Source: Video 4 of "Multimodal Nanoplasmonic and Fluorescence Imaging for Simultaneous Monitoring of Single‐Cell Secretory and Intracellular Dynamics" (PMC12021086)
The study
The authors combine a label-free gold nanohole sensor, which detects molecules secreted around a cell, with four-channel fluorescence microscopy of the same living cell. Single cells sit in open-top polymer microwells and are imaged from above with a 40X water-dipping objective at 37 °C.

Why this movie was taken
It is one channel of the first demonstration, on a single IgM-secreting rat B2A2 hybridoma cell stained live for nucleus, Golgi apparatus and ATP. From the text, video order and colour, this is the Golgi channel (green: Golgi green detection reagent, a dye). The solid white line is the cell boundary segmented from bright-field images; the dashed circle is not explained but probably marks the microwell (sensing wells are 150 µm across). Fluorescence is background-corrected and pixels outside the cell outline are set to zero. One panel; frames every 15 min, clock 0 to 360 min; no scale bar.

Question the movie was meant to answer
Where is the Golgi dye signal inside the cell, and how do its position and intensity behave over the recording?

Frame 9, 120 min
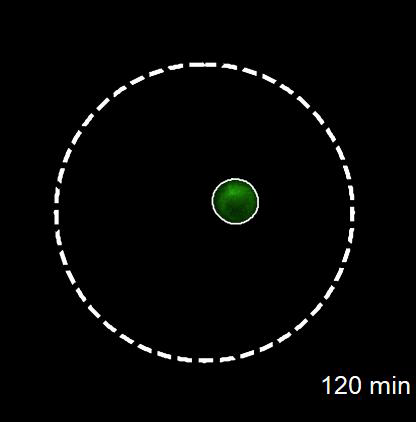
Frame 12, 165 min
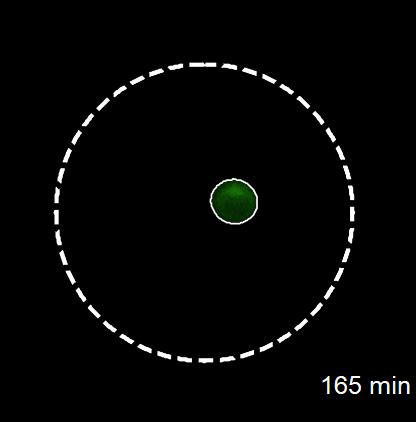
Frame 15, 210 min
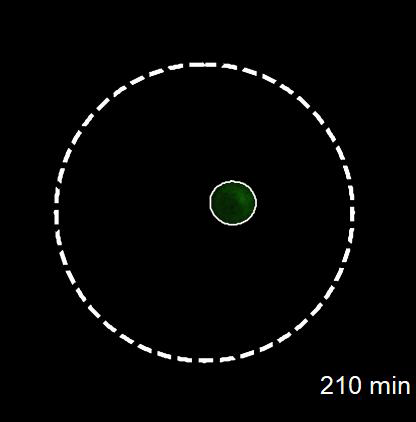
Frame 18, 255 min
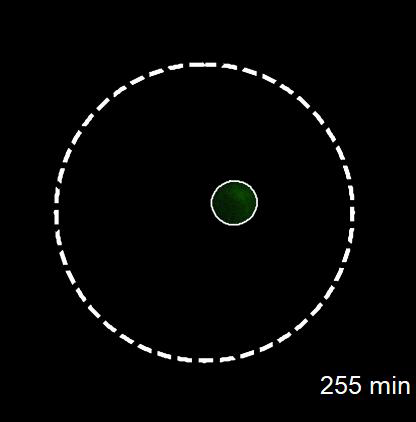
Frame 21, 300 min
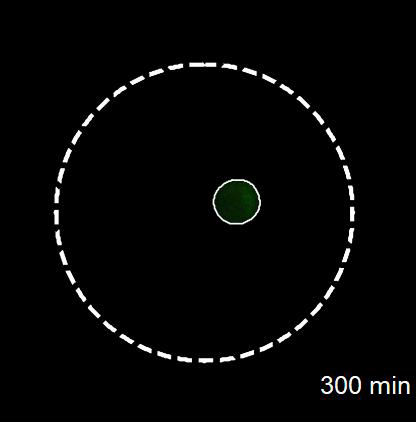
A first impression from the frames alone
Golgi and nucleus turn together in episodes, with reversals and pauses, while the cell hardly travels. In the frames the enriched side swings counterclockwise to 135 min and reverses. It turns clockwise to 210 min, steps back slightly and pauses, then turns clockwise again from about 285 to 345 min. The notes report that the companion nuclear stain and its chromatin pattern follow the same turns, so this is not just a badly located faint peak. Lymphoid centrosome, Golgi and nucleus are known to lie close together, but stop-and-go turning of the whole set in an isolated, unstimulated secretory cell is not explained by the background. Inference: dynein or cortical actomyosin may turn the interior, or a weakly attached cell may spin passively, for example through medium flow or stage and objective motion. If the interior turns relative to the cortex, the secretory pole sweeps around the cell, which would matter for the nearby nanohole signal.

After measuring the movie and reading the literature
One stationary cell's insides turn back and forth
In the one antibody-secreting cell that could be tested, the Golgi and nucleus turn together for hours, reversing and pausing, while the cell stays in place; the paper plots these angles without discussing the turning, and its cause is untested.

What cannot be said comes first. No surface marker, fixed cell, drug or faster sampling is available, so neither the cause nor whether the cortex turns with the interior is tested. The finding rests on 1 of 1 testable cells.

What is seen. The Golgi side and the nucleus of this hybridoma cell sit opposite each other and turn as a pair while the cell stays put. Golgi direction rises from 65 to 121 deg by 135 min, falls to 22 by 225 min, steps back to 34, rests until about 285 min, then falls to -23 by 360 min. The nucleus follows: step correlation 0.89, offset 185 +/- 8 deg. The first reader is right, except that the first clockwise turn ends at 225 min.

Is it real. The Golgi dye fades nearly fivefold, but the nuclear stain does not, and bright-field texture, which needs no dye, also turns (correlation 0.81). Chromatin texture turns in the main episode. The sensor around the cell rotates 0 deg in 24 of 24 steps, with at most 0.3 px drift. The match is not exact: at 180-195 min the nucleus moves +4.5 deg while the Golgi moves -14.5; early chromatin steps of +24 and -26 have no counterpart; cumulative chromatin rotation overshoots by about 70 deg.

What it may mean. Vacuoles in the outer cytoplasm turn and step back with the nucleus, which favours the cell turning as a whole. Against this, one near-edge spot moves -41 deg while the nucleus moves -104, the rim correlation is only 0.59, and an outer vacuole moves more than the nucleus (-138 against -107). Heat could turn a free sphere of this size about 40 deg rms per 15 min, more than the 16.5 measured, so no motor is required; but the cell is held, and the mild persistence of turning argues against pure diffusion. I put passive whole-cell turning at 0.5, interior turning at 0.3 and active whole-cell turning at 0.15.

Repeat. Three companion movies of the same cell agree. The second cell opened has a central nucleus and cannot test it.

Source and literature. Figure 2j already plots these directions for this cell, with the reversal, pause and late turn. The text uses them only to compare with early secretion. The caption and note to Figure S7 were read; its image could not be opened. Antigen-triggered rotation of the nucleus with Golgi reorientation is known in B cells, but it is directed and fast. What remains new is a little confirmation of a plotted curve. Its use is a caution: organelle direction in the laboratory frame need not be direction in the cell's own frame.

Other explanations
1. Interior turns relative to the cortex (dynein or actomyosin): 0.3. For: lagging near-edge spot, weaker rim correlation (0.59 against 0.86), non-rigid vacuole motion, mild persistence. Against: rim correlations are low (0.35-0.7), spot identity is ambiguous, tilt distorts rim angles. Not excluded.
2. Active whole-cell turning (cortical or adhesion forces): about 0.15. Same evidence as the best explanation plus the persistence; no direct test.
3. Directed lymphocyte polarisation: 0.05. Against: reversals and no fixed final direction.
4. Flow from stage steps or the objective: a form of the passive explanation; untested. The paper says the dipping objective mitigates sloshing.
5. Stage, image rotation or drift: rejected, 0 deg in 24 of 24 steps.
6. Bleaching shifting the Golgi centroid: rejected as the main cause, because the non-fading nucleus turns too.
7. Dye or Golgi redistribution alone: rejected, because nucleus, chromatin and bright-field texture turn too.

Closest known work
Nearest: PMC12021086 (source, opened): same cell and same angles in Figure 2j. What is left as new is only the chromatin and bright-field co-rotation, the Golgi angle after 3.5 h and the zero-rotation sensor control.
PMC9592083 (opened, passages): in B cells touching an antigen droplet, centrosome and Golgi reach the synapse in 5-6.5 min and the nucleus rotates, then moves to the rear. Same: Golgi and nucleus reorient in a B-lineage cell. Differs: antigen-triggered, directed, minutes long.
PMC10365996 (opened, passages): hybridoma cells on earlier plasmonic microwells barely translate (mean squared displacement 0.95-1.85 um2). Differs: no orientation measured in the passages read.
PMC4802043 (not opened, abstract only): actin and LINC tether centrosome to nucleus in resting lymphocytes; relevant to the constant opposition only.
Motor-driven nuclear rotation in spread cells is recalled; searches did not return it, so it is a lead, not a test.

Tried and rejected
Rim-only bright-field correlation: inconclusive and partly adverse. First polar unwrapping spoiled by the white outline; repeated with it masked. Second cell by Gem-mCherry nucleus: uninformative. IgM map: not used quantitatively, because it accumulates. A folder other18 was on disk that I had not opened; only its file list was printed, its images were not used.

